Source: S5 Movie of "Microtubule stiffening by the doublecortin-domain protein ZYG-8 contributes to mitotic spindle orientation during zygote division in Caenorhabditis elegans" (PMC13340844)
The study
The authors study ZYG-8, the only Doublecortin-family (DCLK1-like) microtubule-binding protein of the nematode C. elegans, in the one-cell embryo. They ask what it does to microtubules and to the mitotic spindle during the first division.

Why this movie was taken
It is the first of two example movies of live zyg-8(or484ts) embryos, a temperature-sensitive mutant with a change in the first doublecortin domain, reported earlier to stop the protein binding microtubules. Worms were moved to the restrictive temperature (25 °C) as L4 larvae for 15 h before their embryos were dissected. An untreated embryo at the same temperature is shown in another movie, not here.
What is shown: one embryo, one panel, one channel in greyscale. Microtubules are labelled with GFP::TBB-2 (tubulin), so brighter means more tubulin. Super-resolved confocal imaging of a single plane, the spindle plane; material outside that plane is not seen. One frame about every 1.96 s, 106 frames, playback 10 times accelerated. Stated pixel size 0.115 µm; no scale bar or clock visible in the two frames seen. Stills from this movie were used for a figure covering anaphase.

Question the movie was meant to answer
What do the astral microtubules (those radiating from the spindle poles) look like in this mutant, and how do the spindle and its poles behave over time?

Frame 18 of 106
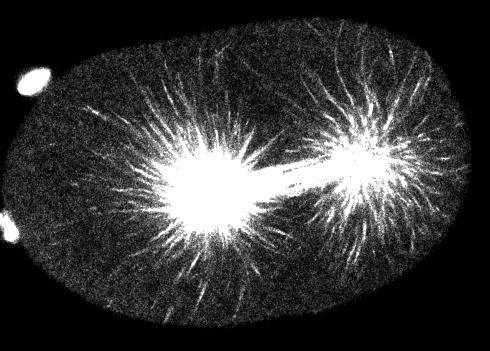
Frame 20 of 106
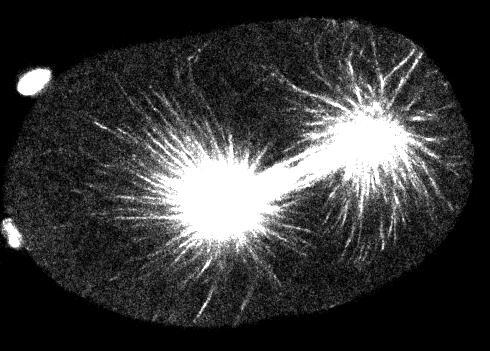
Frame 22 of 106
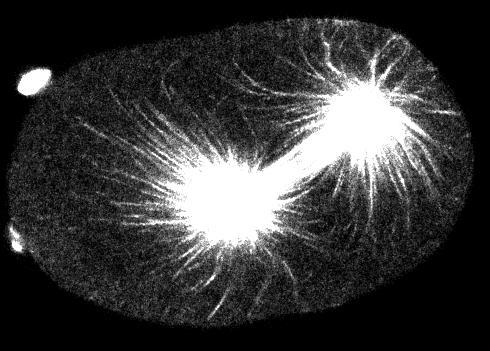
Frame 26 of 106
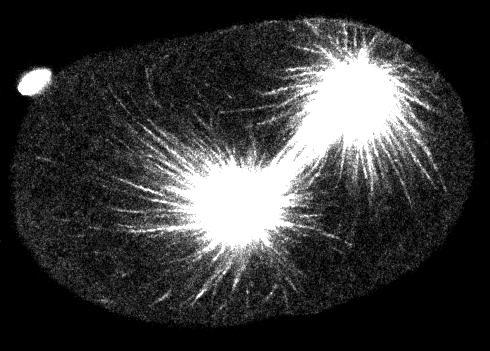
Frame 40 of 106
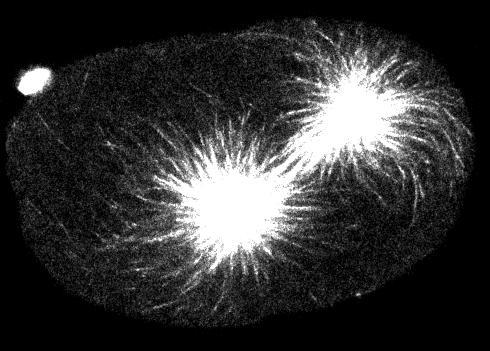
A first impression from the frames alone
One asymmetric excursion: fast outward swing, long stall beside the cortex, very slow return, no further oscillation. The posterior pole crosses to the lateral cortex within several frames. It then parks there for about 14 s and creeps back to the long axis over roughly a minute without overshooting. A simple force-driven oscillator should return about as fast as it left. The stall suggests that the restoring force is weak, as expected if astral microtubules bend instead of pushing. Alternatively, pulling force may collapse as anaphase ends while the pole is displaced. Normal embryos usually make several more regular swings (established knowledge). The mechanism is inferred.

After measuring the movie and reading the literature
Large spindle swing pauses, returns slowly, then overshoots
In one worm embryo with bendable microtubules, an end of the division spindle swings far to one side, hardly moves for about 20 seconds, returns at half the speed and crosses to the other side; a second mutant embryo swings even further but returns at a normal pace.

The zyg-8(or484ts) protein cannot bind microtubules normally, and the spindle rocks violently in anaphase. The first reader saw one asymmetric excursion: stall, slow return, no overshoot, suggesting weak restoring force or collapsed pulling. Testing either needs three-dimensional tracks, an anaphase-onset marker, more mutants and reduced pulling. None was available, so cause remains untested.

What is seen, in one embryo: the posterior pole first swings to +4.2 µm, then crosses 10.7 µm in 33 s, stays within 0.5 µm of its extreme for 20 s and returns 9.4 µm in 63 s. It is therefore one swing of a series. It also overshoots by 2.5-3 µm, confirmed by distances to both cell edges and after removing the refocus step at frame 49.

Against generalising: the second mutant swung further, to -8.0 µm, and returned in 37 s. The slow return is 1 of 2 mutant embryos and 1 of 3 fully tracked large returns. Most of the stall is an ordinary turning point: 27 % of the cycle lies near the extreme, against 20 % for a sine. Turning points are broad in 3 of 3 fully flanked mutant peaks (26-27 %) and not in 16 of 16 from the three other embryos (18-23 %). Peaks beside movie ends are mixed, making 4 of 6 for the mutants, and genotype is confounded with swing size.

On mechanism, evidence cuts both ways. The paper measured a much lower centring corner frequency in this mutant (0.9 mHz versus 0.19 Hz), which supports a weak restoring force. But a weak-spring model predicts abrupt reversals, and the second mutant shares the defect without the slow return. Passive relaxation after pulling collapsed should be fastest at first and stop at the centre; this return is slowest at first and crosses. That shape is also common to ordinary swings, so it excludes only the passive case. Other embryos slow in late swings, and their last small ones lengthen, which fits oscillation die-down; but here the swing doubles in duration at 0.88 of its amplitude, which they do not show. The best inferred reading is uneven fading of pulling on top of a weak restoring force, at about 50 %.

The nearest paper is the source itself: exaggerated swings and failed re-centring in die-down, rescued by reducing pulling. Its stills from this movie end at 1:08.67, inside the stall. What is left as new is small: timing of this swing and its later overshoot. I withdraw the earlier claim of late realignment, because this spindle drifts again to -17° and the second mutant ends 8-16° off axis.

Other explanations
1) Weak restoring force alone (first reader). For: paper Table 1 gives a centring corner frequency of 0.9 mHz in or484ts (N=12) versus 0.19 Hz untreated (N=11); curvature and tortuosity are raised in fixed mutants (Fig 6). Against: S6 swung to -8.0 µm and returned 9.3 µm in 37 s, peak 0.47 µm/s; a weak-spring model predicts near-uniform speed with rapid reversals, not a stall; overshoot needs another force. Likely contributes to amplitude and perhaps slowness; about 20 % as sole cause.
2) Pulling collapses and the pole relaxes passively. For: late anaphase. Against: slowest when most displaced, then overshoots. About 5 %.
3) Metastable off-centre position of bent confined microtubules (PMC3375304). For: near-rest for 20 s, curled microtubules. Against: spherical theory without pulling; S6 f67 dwells 12 s. About 8 %.
4) Out-of-plane motion or refocusing. For: defocus at f15-19 and f43-48, step at f49. Against: pole in focus in the stall; return unchanged at 63 s after step removal. About 12 % as main cause.
5) Ordinary turning point of a large slow swing. A sine spends 20 % of the cycle this near its extreme (tested with the same smoothing); this peak 27 %, S6 27 and 26 %. Explains most of the apparent stall, not the slow return.

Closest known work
PMC13340844 (source, opened): nearest. Same mutant, same movie, exaggerated swings and failed re-centring. Left over here: swing-by-swing timing of one embryo and the overshoot after the last published still.
PMC11297845 (opened, passages): weaker restoring force gives larger swings with near-uniform speed and rapid reversals, stated as not reported in C. elegans. Same: amplitude. Differs: no stall.
PMC3375304 (opened, passages): bent confined microtubules can hold a spindle off-centre. Differs: theory, sphere, no pulling.
PMC5071606, PMC7511230, PMC13712525: search hits only, not opened.

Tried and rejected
Stall as a focus artefact: rejected, pole in focus. Slow return made by the refocus step: rejected. Flat peaks made by smoothing: rejected for the 3 inner peaks (synthetic sines and four smoothings). Passive spring return: contradicted. Soft-microtubule simulation: poles only separate along the axis. Late realignment as a general feature: withdrawn. Not possible: 3D tracks, alignment to anaphase onset (no chromosome label), more mutant embryos, GPR-1/2-depleted movies; stiffer simulations not opened (5-movie limit).

